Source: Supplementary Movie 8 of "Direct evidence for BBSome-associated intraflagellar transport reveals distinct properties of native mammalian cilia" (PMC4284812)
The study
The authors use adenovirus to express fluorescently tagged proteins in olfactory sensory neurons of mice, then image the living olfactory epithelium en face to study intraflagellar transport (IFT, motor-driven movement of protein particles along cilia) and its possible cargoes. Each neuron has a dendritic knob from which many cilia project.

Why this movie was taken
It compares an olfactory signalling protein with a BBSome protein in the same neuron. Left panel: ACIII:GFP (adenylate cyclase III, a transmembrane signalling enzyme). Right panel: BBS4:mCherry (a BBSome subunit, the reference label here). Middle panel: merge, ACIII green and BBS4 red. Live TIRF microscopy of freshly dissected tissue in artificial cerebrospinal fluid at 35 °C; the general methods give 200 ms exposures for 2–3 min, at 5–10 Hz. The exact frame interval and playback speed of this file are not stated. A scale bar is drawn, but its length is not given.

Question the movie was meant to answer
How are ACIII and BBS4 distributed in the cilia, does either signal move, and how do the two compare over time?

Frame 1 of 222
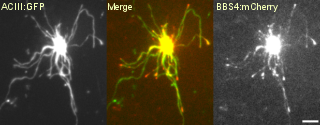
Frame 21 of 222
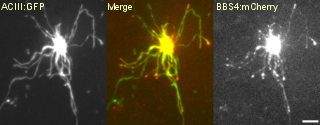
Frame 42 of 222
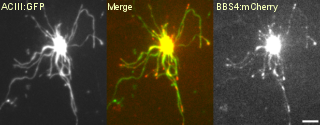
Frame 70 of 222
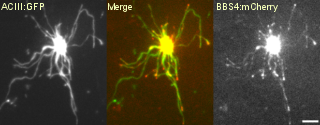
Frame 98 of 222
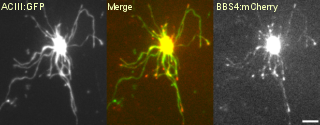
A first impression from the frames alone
A minor mobile ACIII fraction accompanies BBS4 mainly on returning particles. My notes repeatedly record faint ACIII:GFP spots moving toward the knob with BBS4:mCherry particles (e.g. frames 1-42, 126-154, 154-182, 182-210). Outward co-movement was seen only on the curving shaft (frames 42-70), and bright outward bundle trains showed none. The ACIII outline hardly changes on the contact sheets, so this rests on close tracking of a small modulation. BBSomes are known in other cilia to load some membrane proteins for retrograde removal. The inference is that most ACIII is free in the membrane while returning BBSome trains retrieve a little. A membrane bulge around a train, or easier detection of slower inward particles, could mimic the bias.

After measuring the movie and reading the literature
Smell-signalling enzyme rides mostly on inbound cilia transport
In one living mouse smell neuron, transport particles moving back toward the cell carried about twice as much of the signalling enzyme adenylyl cyclase III as equally bright outbound particles in 10 of 10 cilium segments (4 significant on their own), but inbound particles are also slower and this was not fully separated from direction.

Caveat first: this is one neuron in one compressed movie. There is no neutral membrane marker and no BBSome mutant, so cause cannot be tested, and speed is not fully separated from direction.

The source paper found that a small part of ciliary ACIII moves with BBSome-bearing trains: 14.4% of particles, in about a third of cilia. It did not say which way they were going. The first reader suspected mainly inward.

In this cell, that is so. I built paired kymographs, separated outward from inward motion and asked how much ACIII modulation accompanies each unit of BBS4 modulation. In ten segments without shared proximal paths it is 0.09 outward and 0.20 inward, with inward larger in 10/10, though only 4/10 are significant alone. Pairing channels from different cilia gives zero. Tracks in the two directions have equal BBS4 brightness, yet ACIII contrast is 1.2 against 2.1 grey levels.

The brightest outward train in the long bundle carries no detectable ACIII, although injected streaks are recovered; two inward tracks there do carry it. This also argues against red-to-green leakage, which has no direction.

Outward ACIII is not confined to the curving shaft, as the reader thought. It is clear in the right arch, the straight lower cilium and the long left cilium. In the curving shaft the directions are nearly equal.

The main weakness is speed. Inward particles are slower. In a shared middle band the bias is 10/10 with z=5.7, but in the fast bands where most outward trains run it falls to 7/10 and is not significant. Slower inward particles also carry more ACIII. Slow trains holding diffusing ACIII longer could thus explain part or all of it.

The same analysis on realigned companion movies shows no inward bias: 0/4 cilia for IFT88 and 2/4 for Arl13b. The method does not create it, although those are other cells with more motion.

Preferential loading for return would fit BBSome-dependent removal of phospholipase D in Chlamydomonas. Against a general rule, SSTR3 showed no inward bias in cultured cells. Nothing here shows ACIII leaving the cilium.

In sum, the minor mobile fraction is in the paper; its inward bias is not in the text, Figure 7 or the supplement, and I found no print report of it for ACIII. It is a possible new instance of a known principle. Scoring the authors' 479 particles by direction and speed would settle it.

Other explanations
1. Speed/trapping: slower trains hold diffusing ACIII longer, so inward trains look loaded. For: inward tracks are slower (0.36 vs 0.57 samples/frame); rho -0.24 with speed on inward tracks; bias not significant in the fast bands. Against: 10/10 in the matched 0.3-0.5 band and the inward effect survives a speed term. The strongest rival, about 30%.

2. Membrane bulge at trains. For: no neutral membrane marker; ACIII scales with BBS4 on inward tracks (rho 0.6). Against: the largest outward trains show none; peripheral Arl13b shows no matching bias. About 10%.

3. Red-to-green bleed-through (dual-band filter in the methods). For: inward slopes often near 0.2, ACIII scales with BBS4. Against: brightest outward train gives 0.4±0.6 ACIII for 21.3 BBS4; red debris ratio 0.06; leakage has no direction. About 3%.

4. Regression dilution: poorly sampled slow outward BBS4 lowers the outward slope in slow bands. For: outward trains are mostly fast. Against: outward is also low (0.077) in the 0.5-0.8 band where it is well sampled. Contributes, unlikely to explain all; about 8%.

5. BBS4 bleaching on returning trains. Against: BBS4 contrast equal and absolute ACIII higher. About 3%.

6. Overlapping cilia with opposite traffic. Possible in the long bundle; unlikely in all 10 segments. About 5%.

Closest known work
Nearest, opened: PMC7963478. Chlamydomonas phospholipase D enters by diffusion and leaves via BBSomes on retrograde IFT trains (citing Lechtreck 2013; Liu & Lechtreck 2018). Same principle; different organism and protein, with mutants. Left as new: a quantitative inward bias for ACIII in one native olfactory neuron, cause untested.

PMC4284812 (source, opened): minor ACIII fraction on BBS4 particles, no direction analysis.

PMC3736543 (passages read): SSTR3 active share 27% outward vs 13% inward by one test, 22% vs 24% by another: no inward bias for that receptor, which counts against a general rule.

PMC9300729 (passages read): OCR-2 moved both ways by IFT in C. elegans.

PMC9868275 (passages read): AC3-positive cilia persist in Bbs1-null brain, so AC3 entry there does not need the BBSome; removal not tested.

PMC5874067, PMC6777367 (abstract listing only): BBSome-linked GPCR export in cultured cells. The 2018 BBSome-train GPCR removal paper did not come up in searches and was not read. Searches for BBSome with ACIII gave no directional ACIII result.

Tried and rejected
Tested and rejected as main cause: bleed-through, drift, registration error, channel time lag, bleaching, brightness mismatch. Speed mismatch was tested and could not be rejected fully. Removing overlapping proximal paths took the count to 10/10. One near-knob path, L, overlapping other shafts, was reversed on the first pass and was not in the later sets. Uncorrected control movies drifted several pixels and were realigned. Some hand-placed lines missed the particles (one inward long-bundle line, the inward long-left line, the outward upper-left line) and were not used.

